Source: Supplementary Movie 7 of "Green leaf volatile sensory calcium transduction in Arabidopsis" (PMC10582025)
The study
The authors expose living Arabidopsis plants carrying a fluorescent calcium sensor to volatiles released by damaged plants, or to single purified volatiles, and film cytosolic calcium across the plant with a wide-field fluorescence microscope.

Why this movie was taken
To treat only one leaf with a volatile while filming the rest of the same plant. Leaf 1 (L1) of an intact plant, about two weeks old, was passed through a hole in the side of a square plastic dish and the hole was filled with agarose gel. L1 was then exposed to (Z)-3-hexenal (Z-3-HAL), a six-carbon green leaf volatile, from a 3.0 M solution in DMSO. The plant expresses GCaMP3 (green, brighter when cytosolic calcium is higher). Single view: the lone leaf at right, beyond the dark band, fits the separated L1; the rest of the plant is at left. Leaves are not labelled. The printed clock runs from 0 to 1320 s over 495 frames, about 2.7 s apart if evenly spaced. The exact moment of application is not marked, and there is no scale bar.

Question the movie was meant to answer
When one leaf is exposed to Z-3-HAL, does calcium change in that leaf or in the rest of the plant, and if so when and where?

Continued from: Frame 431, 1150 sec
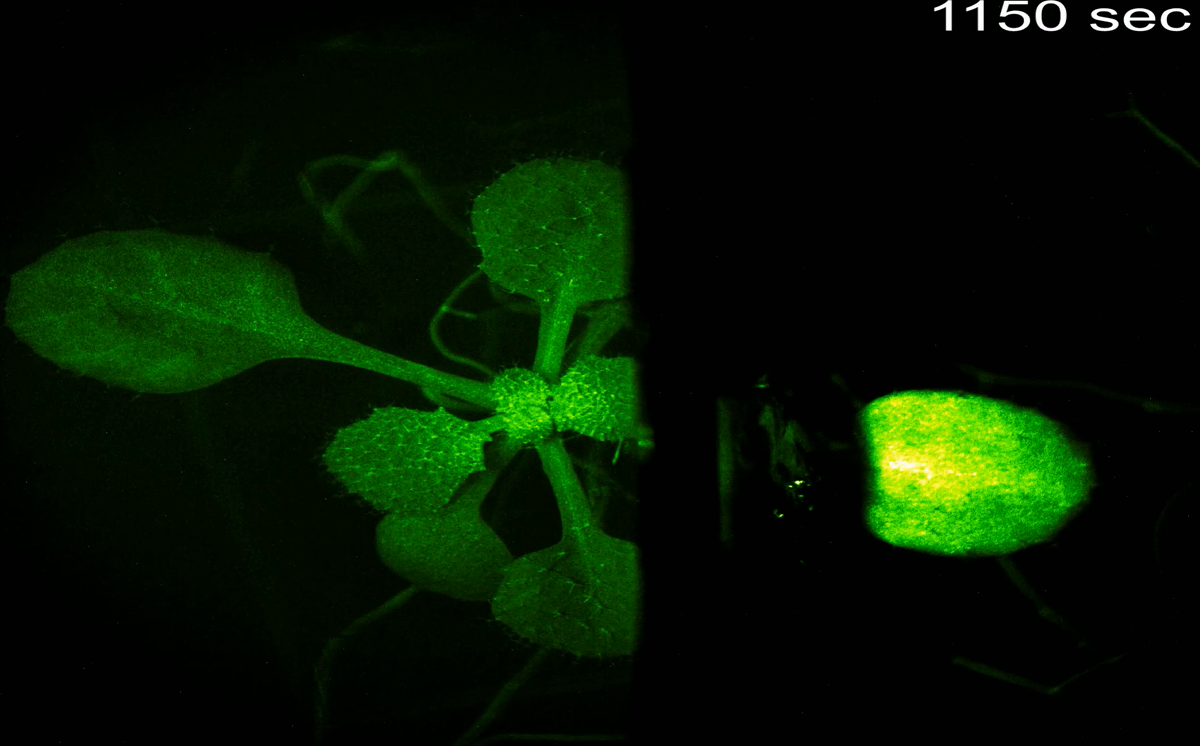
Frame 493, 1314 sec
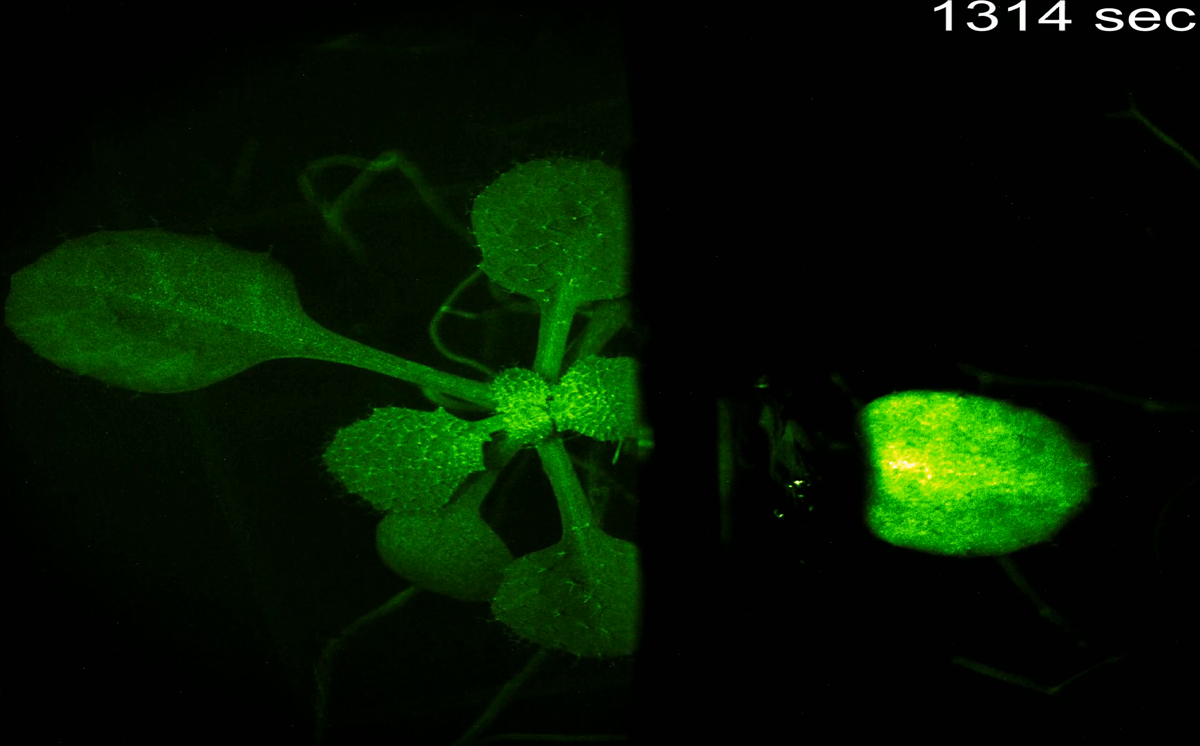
Calcium in L1 is still falling slowly when the movie ends, and the leaf has not returned to rest. GCaMP3 fades without a sudden step from 1150 to 1314 s, leaving roughly half of the peak rise across the leaf. The side of the blade that had stayed higher now dims too, and the strongest signal shrinks to a narrow strip along the basal midrib. Cells are probably removing calcium slightly faster than it enters, with some influx persisting as Z-3-HAL or its reactive products linger. Damaged cells with weak pumps, or losing sensor, could produce the same slow fall, and the movie ends too early to tell.

The rosette shows no late rise. The large leaf opposite L1 is back within about 1% of its starting brightness and slightly dimmer around its midrib, and the other leaves are nearly steady or a few per cent dimmer, as slow drift or bleaching would produce.

Z-3-HAL exposure therefore coincides with a strong, lasting calcium rise in L1, spreading from tip to base, with no wave in the visible rosette over about 20 minutes. Signals that do not raise calcium, or changes in hidden tissue, remain possible.

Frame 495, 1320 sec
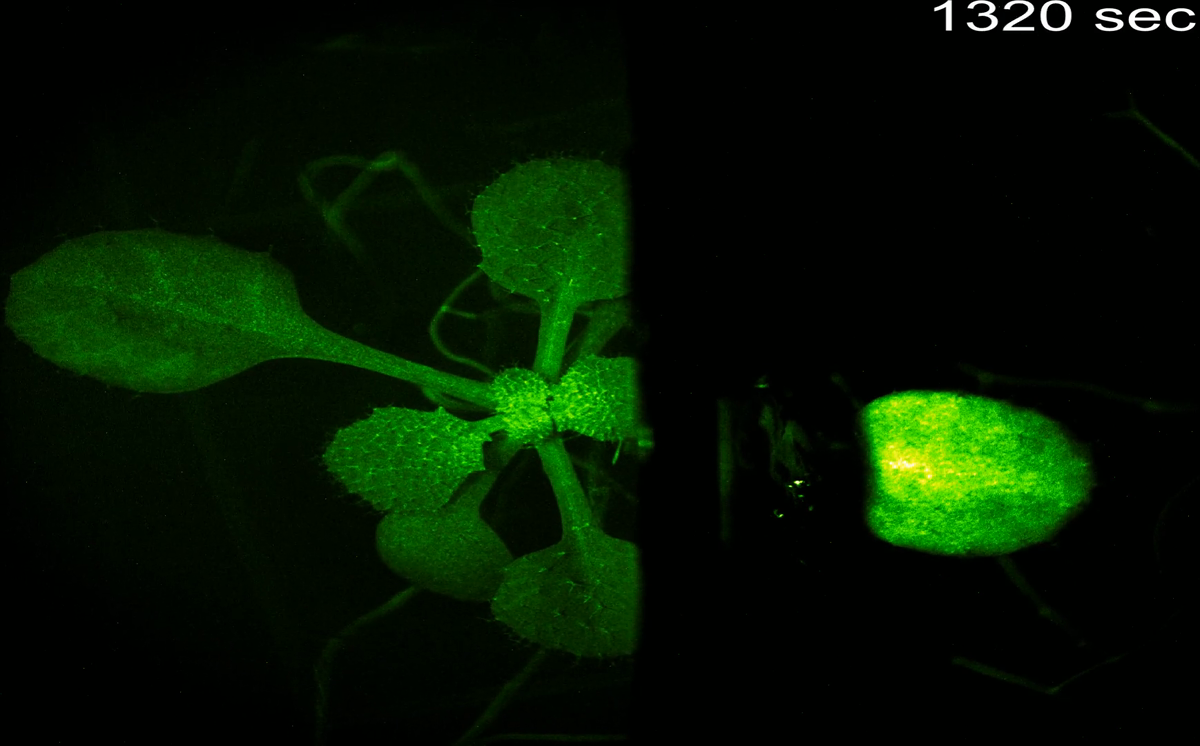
Calcium in L1 does not visibly change over these last six seconds. It stays far above rest and highest along the basal midrib, so the leaf ends the movie only partly recovered. Entry and removal must be close to balance, because the decline seen over the preceding minutes is too slow to show in so short an interval.

The rosette, including the shoot apex and the petioles joining it, is also unchanged, and no late wave appears.

The movie therefore supports a response confined to the exposed leaf, but cannot show why it stays there. Z-3-HAL may act only on cells it reaches directly, or a relayed signal may stop in the petiole hidden by the agarose. Wounding L1 in the same setup would test whether that route can still carry a calcium wave, and DMSO vapour alone would test whether the solvent contributes.

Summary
Arabidopsis leaf cells keep cytosolic calcium low by pumping it into stores and the cell wall. A stimulus that opens calcium channels raises it, and GCaMP3 brightens. Here L1 was exposed to Z-3-HAL while still attached to the plant. L1 is at rest until about 84 s, brightens weakly across its blade from about 95 s, and is strongest in distal veins by 166 s. The rise converges on the midrib junction by about 244 s and spreads into tissue between veins from about 250 to 320 s. That tissue shows a brief first wave, peaking from about 300 s near the tip to 425 s toward the base; it dips, then turns upward from about 380 to 460 s in the distal blade, while the basal midrib becomes the brightest tissue. A slower second rise makes the signal nearly leaf-wide by 652 s and highest near 800 s. L1 then declines slowly from the tip and one side, but keeps roughly half its peak rise at 1320 s. Entry probably exceeded removal early, nearly balanced it on the plateau, then fell slightly below it. Lingering Z-3-HAL or cell damage could explain the incomplete recovery. The visible rosette shows no calcium wave.

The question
Calcium rises strongly in L1, the leaf exposed to Z-3-HAL, and not in the rest of the visible plant. The 0 and 320 s frames show the rise in L1, 652 s shows it across nearly the whole blade, and 1150 and 1320 s show partial decline. L1 brightens more than six-fold, whereas no rosette leaf rises by more than about 3% and several end slightly dimmer, without a front. The movie answers where and in what order clearly, but the whole question only partly. Application time is unmarked, so sensing delay is unknown. No solvent control is shown, and the connecting petiole is hidden. Brightness here is display brightness, so the fold changes are approximate, and this is one plant.

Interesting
1. Distal veins lead and tissue between them follows (about 117 to 320 s), after a weak blade-wide rise. The response takes over three minutes to run down the visible midrib, probably slower than wound waves in veins (60 to 1000 µm/s, PMC9586480). Vein-associated cells may relay a signal to mesophyll, or simply receive Z-3-HAL earlier or hold more sensor. The order is clear, the relay uncertain. In the same study, cell-type-specific sensors show that veins and mesophyll can both respond early; imaging both in one leaf, and glutamate-receptor-like channel mutants, would test a relay.

2. Tissue between the veins responds twice: a first wave that fades within a minute or two, then a larger, lasting rise. A leaf with the same sensor exposed near its tip also shows both phases (Supplementary Movie 5), so the dip is not peculiar to this plant. Two phases of calcium entry, a changing dose, or late epidermis over early mesophyll could explain it. I am sure of the dip, unsure of its cause. A brief controlled vapour pulse, channel blockers and imaging that separates the layers would help.

3. L1 stays bright for over 15 minutes and falls first at the tip and along one side. Continued signalling, uneven exposure or damage at high dose could explain this; the tip-exposed leaf in Supplementary Movie 5 returns much closer to rest within 19 minutes. Some late signal may not be calcium: tissue between veins also brightens slowly in lines meant to carry the sensor only in guard cells or veins. The pattern is clear, the cause open. A dose series, washout, viability dye and exposed plants without the sensor would separate these.

